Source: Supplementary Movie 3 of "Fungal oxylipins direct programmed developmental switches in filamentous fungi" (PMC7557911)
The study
The authors ask whether oxylipins (oxygenated fatty acids) that filamentous fungi make themselves act as developmental signals. They add purified oxylipins, among them 5,8-diHODE, to cultures of Aspergillus fumigatus and other fungi and follow hyphal growth and form by time-lapse microscopy.

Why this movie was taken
It is the solvent control for a second commonly used wild-type clinical isolate of A. fumigatus, CEA10. Germinated spores grow in glucose minimal medium (GMM) containing ethanol (EtOH) and no added oxylipin; a companion movie shows the same strain with 5,8-diHODE. Single panel, phase contrast, 20x objective, no fluorescent marker. According to the methods, cultures were grown at 37 °C in microlitre-volume microfluidic wells and imaged every 15 min for 5 h. The movie covers 15-20 h after inoculation; the printed clock counts hours of acquisition, from 0.001 to 5.005 h. Scale bar 50 µm.

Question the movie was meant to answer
How do hyphae of this strain grow, and what form do they take, over five hours in medium with solvent alone?

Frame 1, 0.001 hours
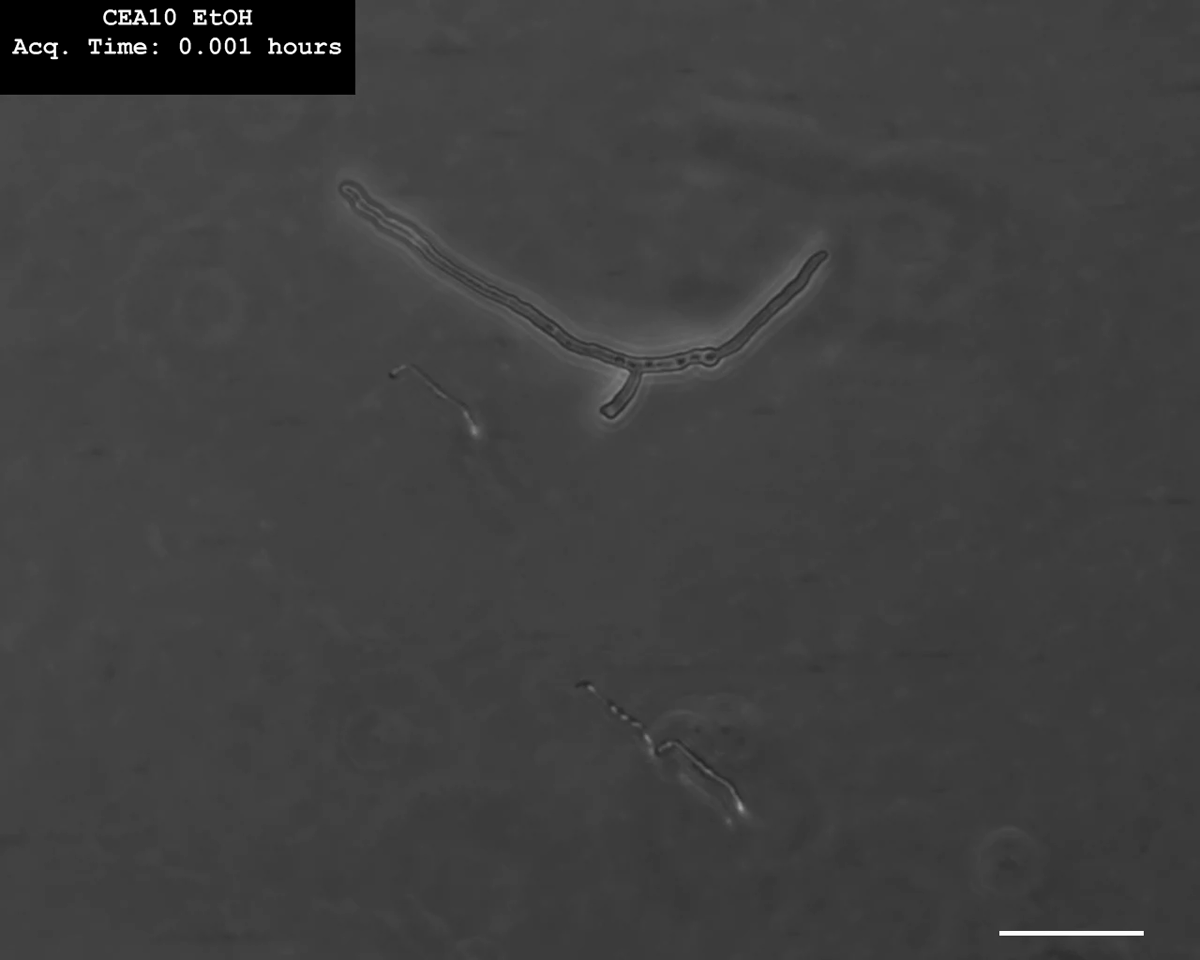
This is a single young mycelium of *Aspergillus fumigatus* CEA10, about 15 h after inoculation, when the germinated spore has become a small polarised colony. A hypha is a walled, multinucleate tube that lengthens almost only at its tip. From work in filamentous fungi generally, microtubules and actin carry secretory vesicles to an apical cluster, the Spitzenkörper, which delivers membrane and the enzymes that build chitin and glucan, while turgor pushes the soft apex forward. New tips arise as lateral branches, when polarity is re-established at a site behind the apex, and septa with pores divide the tube into connected compartments.

Here the small swelling near the bend is probably the remnant of the conidium. Two germ tubes leave it in different directions, one roughly 140 µm long and the other about 50 µm, and the longer one already bears a lateral branch of nearly 20 µm close to the spore. Small dark inclusions near the spore are probably vacuoles or lipid bodies, but phase contrast cannot identify them.

The movie asks how fast these three tips extend, and how often and where new ones form, with ethanol alone. That is the baseline against which 5,8-diHODE is judged; one frame cannot yet show growth.

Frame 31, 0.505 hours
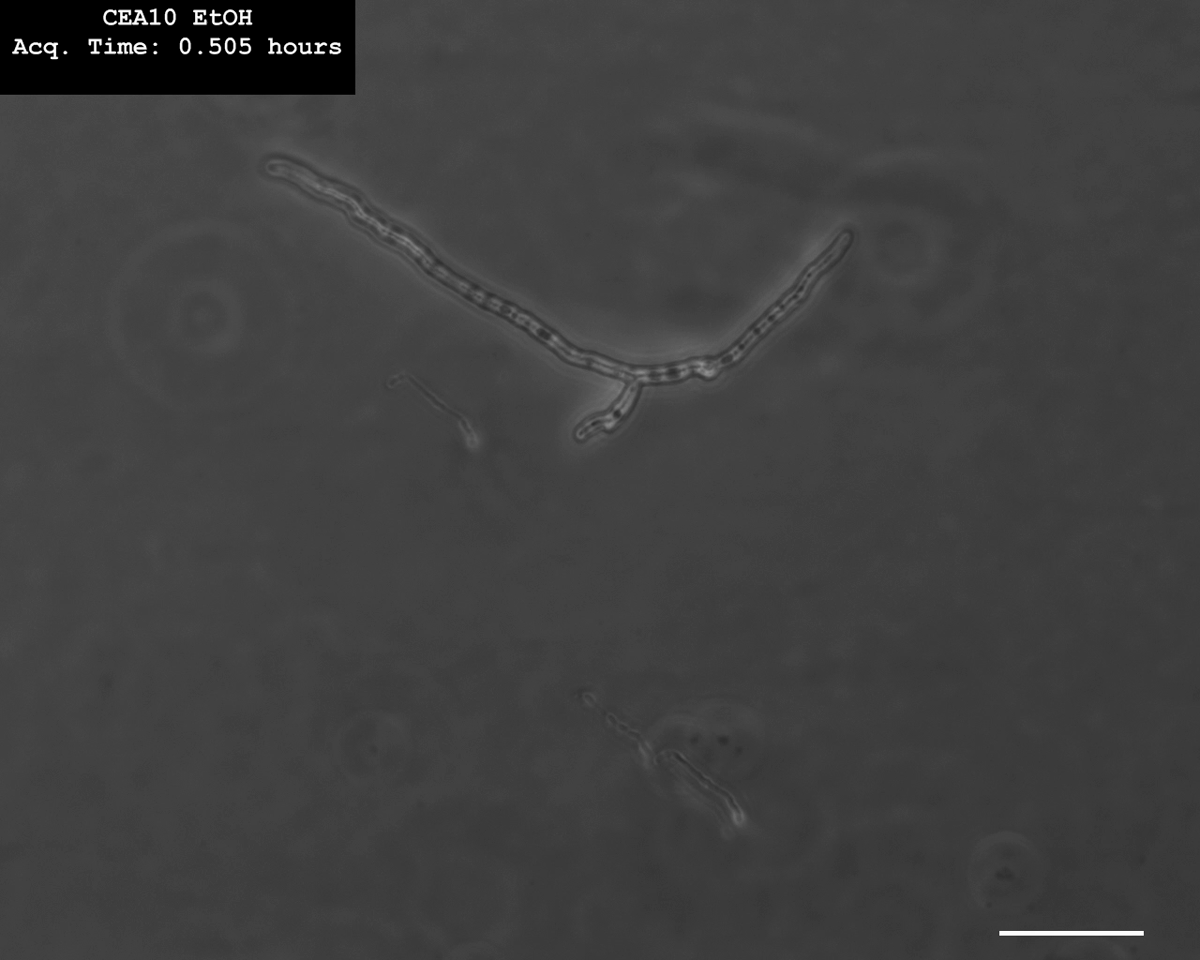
The mycelium is lengthening from all three existing tips and has made no visible new branch, so it is putting its growth into the apices it already has. Allowing for a small shift of the whole field, the long germ tube gained about 28 µm in half an hour, the short germ tube about 15 µm and the lateral branch about 10 µm. Most of this came in the first 15 minutes; all three then slowed, the two shorter ones to under 0.3 µm per minute. The spacing between spore and branch base barely changed, as expected if wall is added only at apices. The longest hypha probably grows fastest because more cytoplasm lies behind its tip.

The lateral branch also turned. By 0.255 h its tip leaves sideways from the former apex, which remains as a small bulge 20 µm from the branch base. Its growth zone probably moved off axis, since set wall cannot be reshaped.

Dark inclusions now line much of the older tubes and have entered the branch, while roughly the front 40 µm of the leading hypha lacks them. Focus changes too, but similar inclusions appear early in companion wells with sharper focus, so organelles, perhaps vacuoles, probably do reorganise, possibly in response to handling or imaging.

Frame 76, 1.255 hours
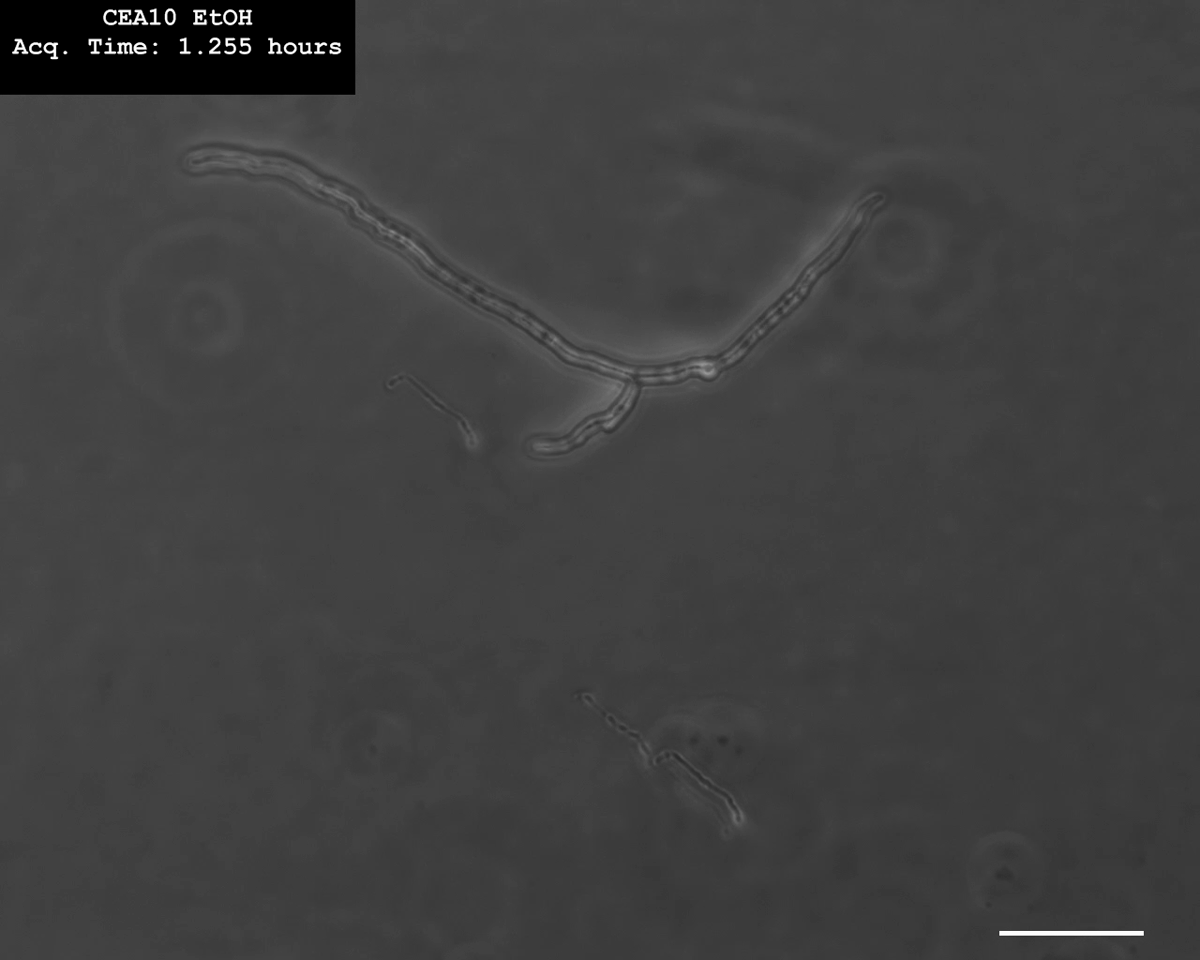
The mycelium keeps extending through the same three apices, but unevenly. All three stay slow during the first half hour and then speed up together in the last 15 minutes. The long germ tube gains about 30 µm in total, creeping at roughly 0.5 µm per minute before reaching about 1. The short tube and the lateral branch each add about 18 µm, at least half of it in that final step. A synchronous change suggests a shared cause, perhaps turgor or vesicle supply through connected cytoplasm. A temperature step across the whole plate is less likely, because tips of the same strain in a companion well on nearly the same clock, with 5,8-diHODE, had regained their pace by 1.0 h and did not speed up at this time; a change confined to this well remains possible.

The branch now matches the older short tube despite having less tube of its own, so a tip can probably draw on the parent hypha. No new branch is clear; the bulge at the branch's bend was present earlier. The dark inclusions remain along the older part of the long hypha, though fainter, so the organelle change was not a brief flicker; part of the fading is focus.

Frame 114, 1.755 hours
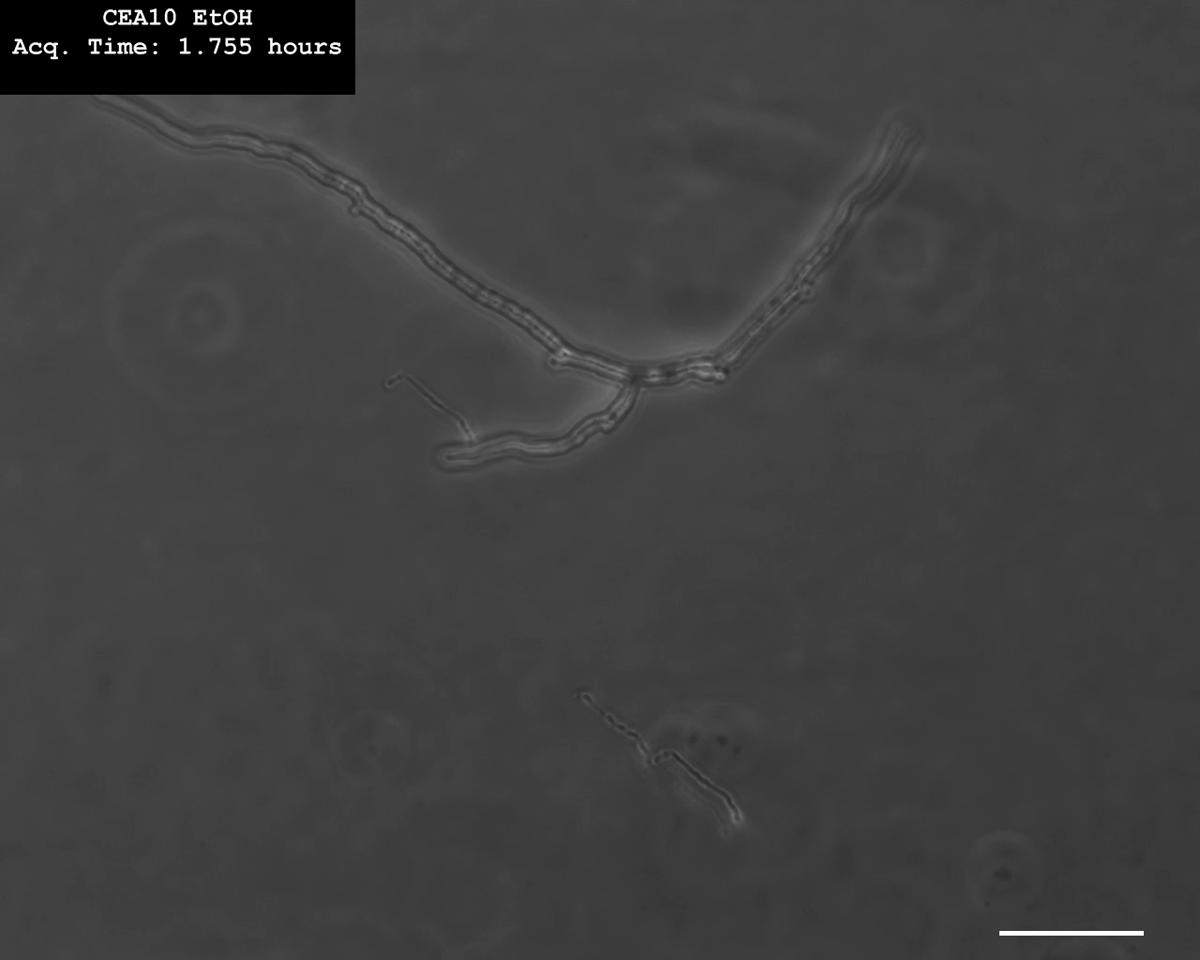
The mycelium now begins to branch while its established tips grow faster. By 1.505 h there is no clear new bud; by 1.755 h the long hypha bears two small ones, about 28 and 115 µm beyond the first branch, and the short germ tube bears one about 40 µm from the spore. A protrusion beside the spore may be a fourth. All arise well behind an apex, so polarity is being re-established in older tube. Local wall softening and vesicle delivery probably push them out, perhaps near septa, which are not resolved here.

Meanwhile the branch gains about 32 µm and the short tube about 28 µm, roughly 1 µm per minute each. The long hypha gains at least 39 µm before its tip leaves view behind the label. The shared acceleration is therefore sustained, and branching does not visibly slow the parent tips. One plausible reading is that vesicle supply now exceeds what three apices can use; a local septal cue is an alternative. The short tube's blurred tip is probably growing out of the focal plane.

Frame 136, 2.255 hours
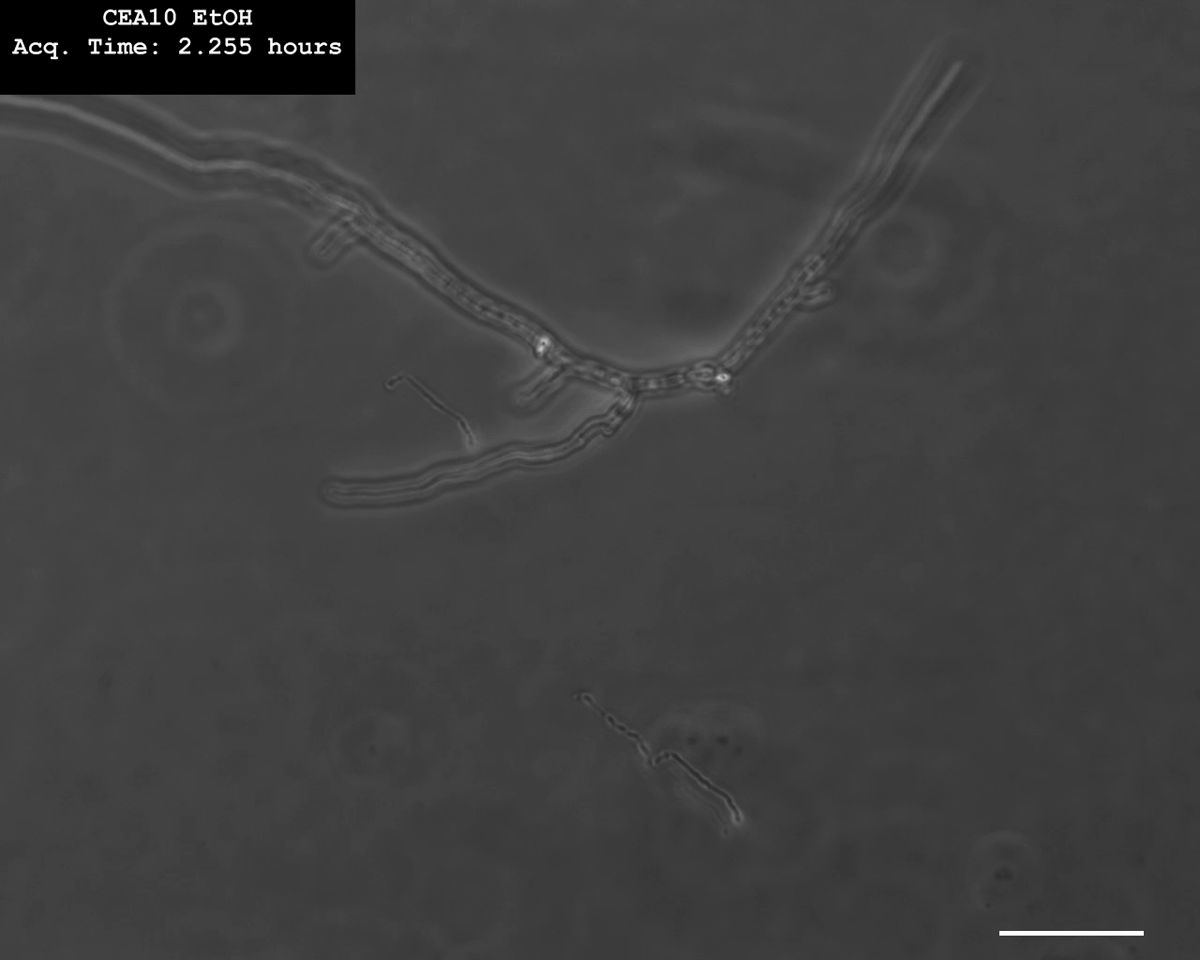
The new buds are becoming true branches, so the mycelium is now driving more apices at once. The two on the long hypha grow in parallel from small bumps to about 10 µm and then 18 µm, at roughly 0.5 µm per minute. Both leave at nearly right angles, and the bud on the short germ tube lags at under 10 µm. The first branch gains about 41 µm, or 1.4 µm per minute, up from about 1, and the short tube adds roughly 28 µm at its defocused tip. Young tips are probably slower because their vesicle supply is still being established, and the established tips show no sign of losing out.

The protrusion beside the spore has barely lengthened but is now bright. A similar bright spot appears by 2.005 h about 9 µm beyond the proximal new branch, where none stood at 1.755 h, and by 2.255 h it is a pair of adjoining points beginning to project from the hypha. Either may be a bud pointing along the optical axis or a refractile inclusion. The long hypha extends beyond view, so its tip speed is no longer measurable, and its distal part has probably left the focal plane.

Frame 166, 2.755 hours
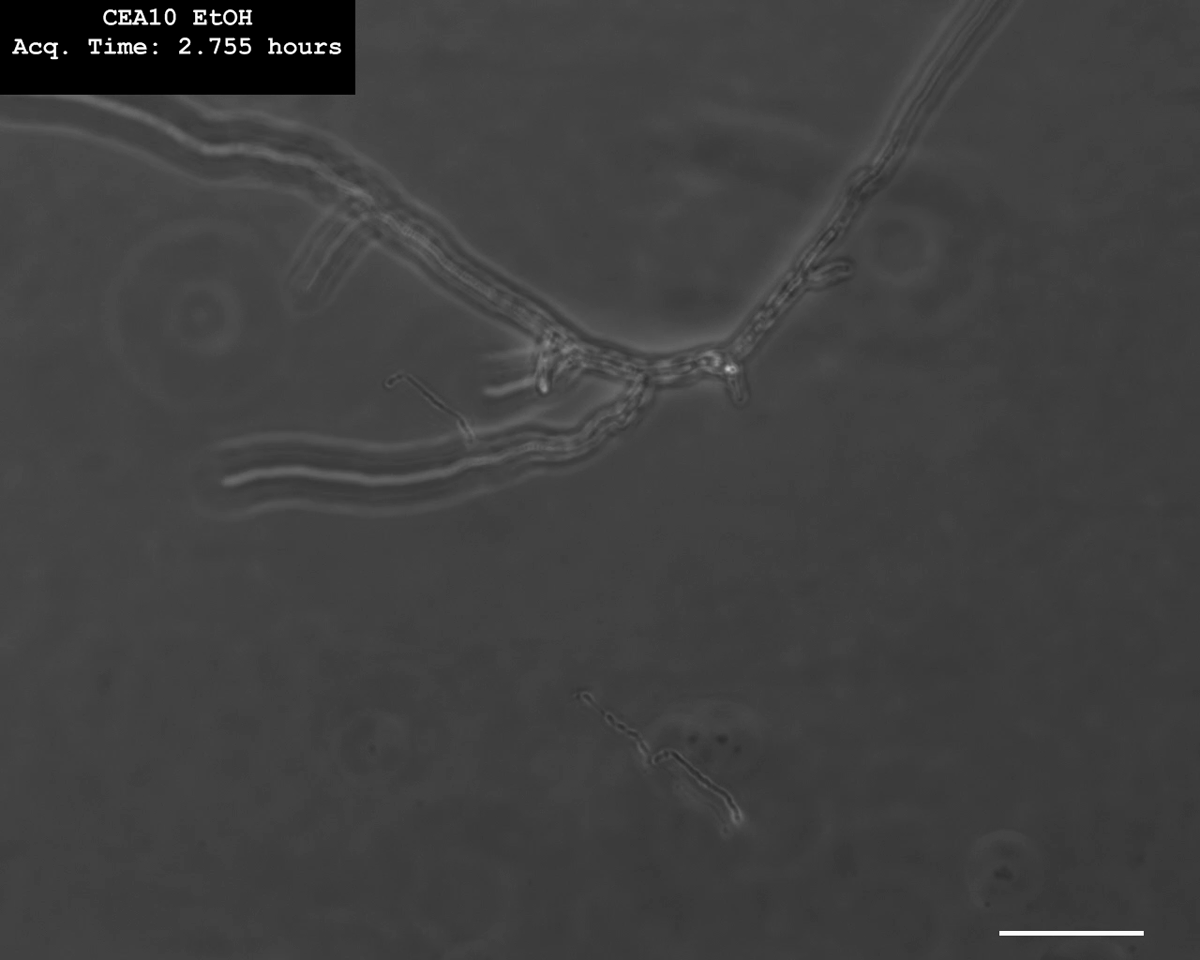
The mycelium is still adding apices. The bright spot just beyond the proximal new branch lengthens into a finger of roughly 15 µm that crosses that branch, and the protrusion beside the spore becomes a tube of about 10 µm. This settles the earlier doubt: both were probably buds seen end-on, not inclusions, which makes five young tips besides the first branch. Two now lie close together on the long hypha, perhaps either side of an unresolved septum or within one compartment.

The distal young branch doubles to about 36 µm and the proximal one reaches about 32 µm, still near 0.5 µm per minute. The bud on the short tube reaches about 14 µm. The first branch gains at least 40 µm, keeping its pace of about 1.3 µm per minute, so new tips still cost it nothing visible. The short tube adds at least 26 µm before leaving view. Between 2.505 and 2.755 h the older tubes also shift together by about 4 µm while nearby debris stays put, so the growing network is moving bodily, perhaps pushed or lifted by its own tips. The first branch's apparent widening is defocus, not swelling.

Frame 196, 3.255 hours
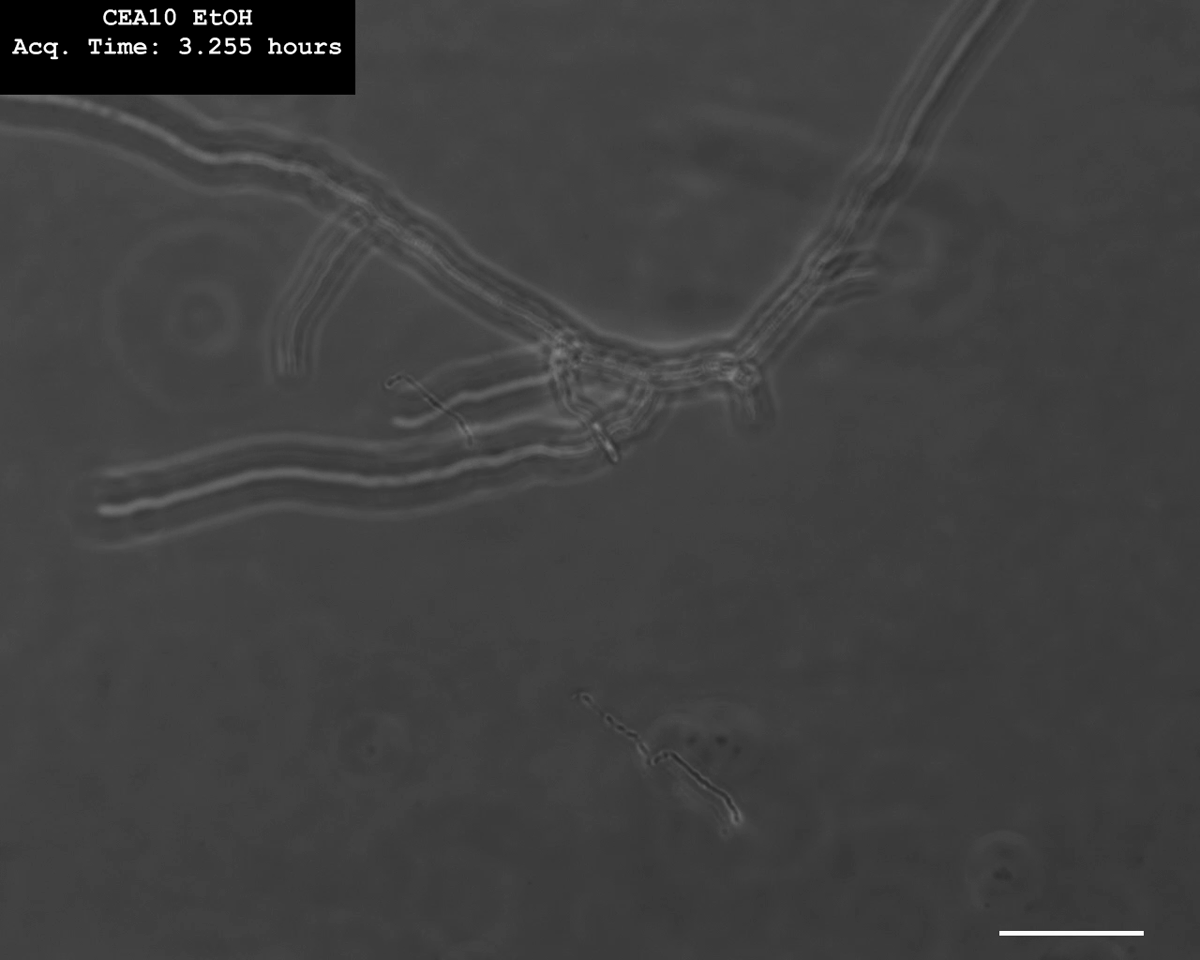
The young branches are maturing into fast-growing hyphae. The two older ones on the long hypha each gain about 30 µm, roughly 1 µm per minute, twice their earlier rate. The finger beside the proximal branch also gains about 30 µm. This fits a gradual build-up of each apex's vesicle supply, though the movie does not show vesicles. The first branch still gains about 45 µm, so it shows no cost. The short-tube bud and the one beside the spore add only about 8 µm each, perhaps reflecting weaker local supply, although blur and growth in depth make these minimum estimates.

The finger bends toward the first branch and passes just beyond it, with its end sharp while the older hyphae blur. It probably crosses at another depth rather than fusing. Because nearby debris is sharp again while the spore region stays blurred, the mycelium itself has probably shifted in depth. The distal branch also curves, so young tips are still adjusting direction.

